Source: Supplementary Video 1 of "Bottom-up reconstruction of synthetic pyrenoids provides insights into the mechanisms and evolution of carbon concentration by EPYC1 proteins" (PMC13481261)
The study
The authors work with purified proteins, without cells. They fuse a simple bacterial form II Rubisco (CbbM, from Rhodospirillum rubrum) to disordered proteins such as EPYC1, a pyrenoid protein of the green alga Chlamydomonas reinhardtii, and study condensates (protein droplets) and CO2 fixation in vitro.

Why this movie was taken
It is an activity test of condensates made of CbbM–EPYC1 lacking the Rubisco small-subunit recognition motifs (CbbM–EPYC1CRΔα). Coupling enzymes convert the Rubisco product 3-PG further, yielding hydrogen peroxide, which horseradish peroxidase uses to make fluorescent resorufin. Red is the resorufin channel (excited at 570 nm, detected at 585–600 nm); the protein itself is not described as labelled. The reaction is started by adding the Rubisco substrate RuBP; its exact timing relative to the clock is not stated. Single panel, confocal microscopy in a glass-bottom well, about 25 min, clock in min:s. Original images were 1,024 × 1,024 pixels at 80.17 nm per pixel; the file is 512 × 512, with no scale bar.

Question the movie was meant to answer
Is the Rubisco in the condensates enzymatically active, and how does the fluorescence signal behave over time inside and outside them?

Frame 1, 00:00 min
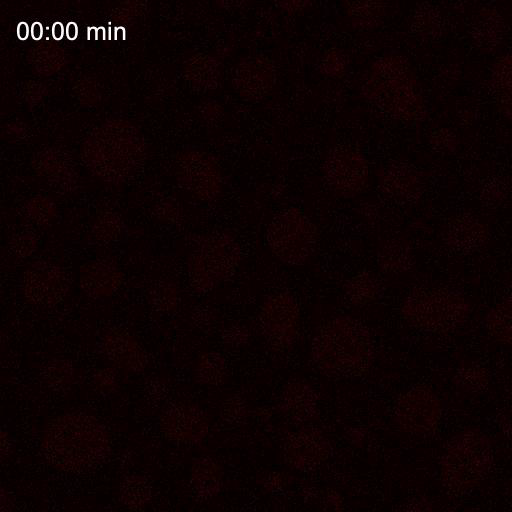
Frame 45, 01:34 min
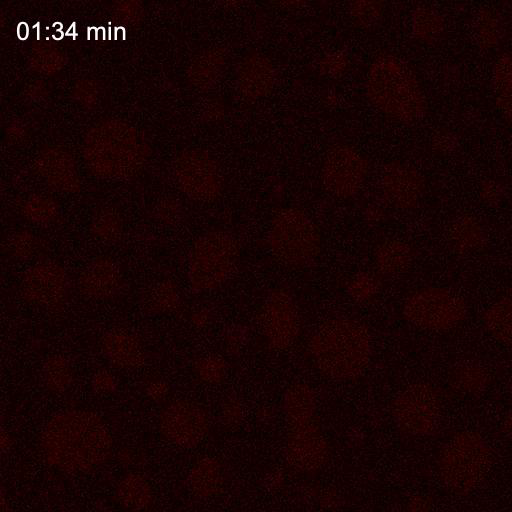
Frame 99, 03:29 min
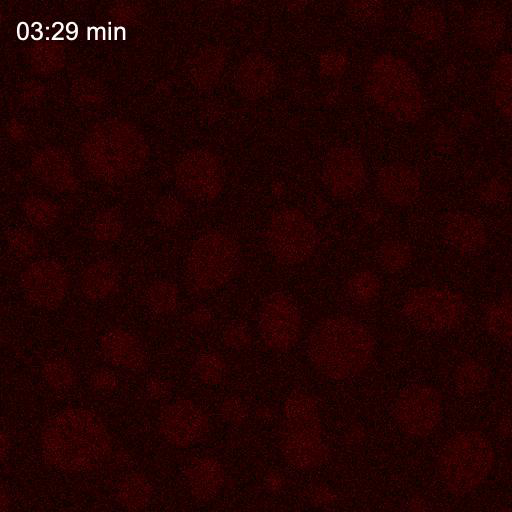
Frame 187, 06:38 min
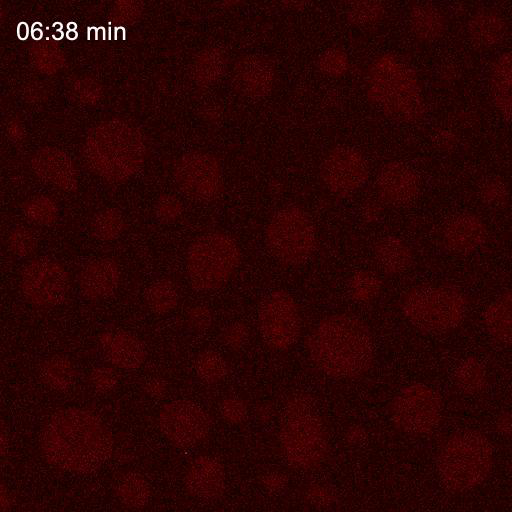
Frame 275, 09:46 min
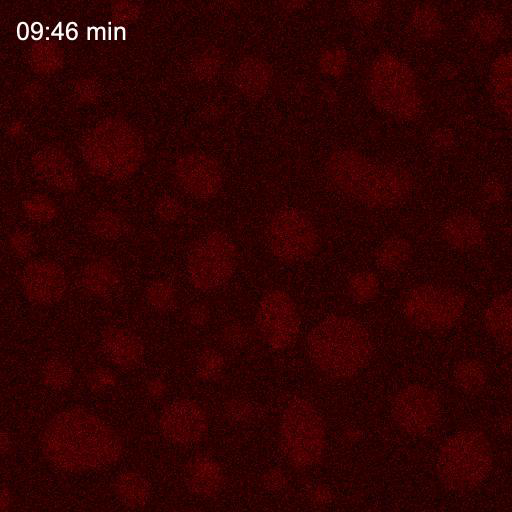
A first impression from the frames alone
The droplet excess of resorufin stays near 1.6-fold while net output falls more than tenfold. Seen: droplets and dilute phase brighten together. After about three minutes the droplets stay about 1.6 times as bright, although the late net rate in the dilute phase is under a tenth of its initial value. Known: a small dye should cross a few micrometres in seconds. Inference: an excess sustained by local synthesis and slow escape should shrink as synthesis slows, so its constancy is a built-in argument for equilibrium partitioning of resorufin into CbbM–EPYC1CRΔα. The droplet brightness then says little about where Rubisco works, which bears on the question the movie was made to answer. Camera offset or a nonlinear display could bias the ratio, and net rate may understate production if dye is also lost.

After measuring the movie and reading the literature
Droplet glow does not track Rubisco reaction rate
In all 36 Rubisco droplets measured, the extra glow kept growing while dye build-up slowed about sixteenfold, so it is mostly dye held or dissolved in the droplets rather than dye freshly made and escaping; the authors plot and mention the lasting excess, and their own dye control argues against simple dissolving.

When Rubisco condensates turn RuBP into 3-PG, coupling enzymes convert that into fluorescent resorufin. Droplets glow more than the liquid, and it is tempting to read the glow as a picture of where Rubisco works. The first reader argued that it behaves like a dissolved dye at equilibrium.

The adverse evidence comes first. The paper already holds the nearest test: resorufin added to these condensates gave K about 1.03, and the authors remark that intensity 'did not equilibrate' after 25 min 'despite resorufin not partitioning preferentially'. Fig. 2d '0 min', the same field, shows dark droplets, while 15 of 15 large droplets are bright in the movie's first frame. Bleaching, wash-out and dead-enzyme tests cannot be run on the movie.

The observation itself holds, in one movie. The mean ratio starts near 1.9, reaches 1.58 by 3 min and stays 1.58-1.62. From 3-5 to 20-25 min it changes by less than 10% in 36 of 36 droplets and less than 5% in 32. Strictly it is not constant: it rises about 3% in all 15 large droplets and falls in 10 small ones. Meanwhile net build-up in the liquid slows 16-fold, from 6.75 to 0.42 units per minute, yet the excess rises 2.8- to 4.0-fold in 36 of 36. A synthetic rate-driven excess, passed through the same test, is detected. Display offset does not remove the plateau.

This argues strongly against an excess maintained mainly by current local synthesis and rapid escape, with net rate standing in for production. A small early share, up to about a quarter of the initial excess at the offsets tried, cannot be excluded.

Equilibrium partitioning does not follow. Dye captured where it is made would also keep a fixed ratio, since both phases add up the same reaction. With K near 1.03, captured dye must stay for hours, so it would have to be bound. The two fits are equally good, and the movie cannot choose.

The control is adverse but weak: other wavelengths, small droplets and a hazy image dominated by refraction. I put effective equilibrium at about 50%, retention at 25%, altered dye brightness at 10%, fast-escape synthesis below 5%. Under the favoured readings, droplet brightness is weak evidence for where Rubisco acts; this is inference, and total activity is not in doubt.

The sustained excess, its size and the partitioning control are in the source paper. What is added is the droplet-by-droplet comparison with falling rate, and the unresolved conflict with the control.

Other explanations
(1) Product retained in droplets (tightly bound or covalently coupled), about 25%. For: accepts K about 1.03, and predicts an equally constant ratio because both phases integrate the same reaction; the first reader overlooked this. With K = 1.03 imposed, the leak model fits only if escape takes hundreds of minutes or never happens (rms 4.4 at 20 min, 1.5 at 80, 0.97 at 200, 0.68 without escape). That fit is no better than plain proportionality (0.70), so the movie cannot choose. Against: no direct evidence of binding. With 80-97% of Rubisco in droplets, dye all trapped where made should give far more than 1.6-fold, so only a small captured share, or dye made mainly by coupling enzymes in both phases, would fit (inference).
(2) Excess maintained by local synthesis plus fast escape, under 5%. Against: wrong sign in 36 of 36, and the injected control shows it would be detected; the illustrative diffusion model falls 16-fold with rate. Caveat: net rate is not gross rate.
(3) Brighter or red-shifted dye in droplets at 570 nm excitation, about 10%. Could reconcile movie and control. Untested. Droplet pH near 7.0 (Supp. Fig. 14) would not raise resorufin brightness (general knowledge).
(4) Offset, display nonlinearity or refraction, about 5%; checks do not support it.
(5) A small early local-synthesis part on top of the above: cannot be excluded. At offsets of 0, 2 and 3.6 a rate-linked term is 0.5, 1.5 and 2.4 of the 9.6-unit initial excess, and at most 0.14 late. It is confounded with offset and start-up.

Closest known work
Nearest: PMC13481261 (source, opened): same excess, non-equilibration and resorufin K about 1.03. Left as new: only the comparison of excess with falling rate, droplet by droplet, and the point that it cannot tell partitioning from retention.
PMC12246476 (opened): lipase condensates; Methods include pure-resorufin partitioning by confocal on 30 condensates (value not in passages read), and a small-dye (Atto565) diffusion time of about 1 s for a 1 um condensate; product per phase is modelled, not read from droplet brightness.
PMC11527791 (opened, keyword passages): small-molecule partitioning depends mainly on solubility and hydrophobicity; no resorufin match.
PMC10777345 (opened, keyword passages): notes apparent activity in coacervates could depend on substrate and product partitioning.
PMC11026464 (opened, keyword search): no match for resorufin, Amplex or product.
PMC6265248 (abstract only): Rubisco-EPYC1 droplets are functional and exchange components rapidly.

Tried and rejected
Local synthesis with fast escape: wrong sign in 36 of 36, with a working positive control. Slow escape over minutes with K = 1.03: poor fit below about 80 min. Black offset or nonlinear display. Field gradient like that in Fig. 2d '0 min': absent from the movie's first frames, dilute columns 10.07-10.30. Exchange delay: degenerate with intercept, not used. Internal gradient or halo: none beyond edge blur. A first diffusion estimate crashed on a formatting error and was rerun. Search for peroxidase coupling of Amplex Red products to protein: nothing directly relevant.

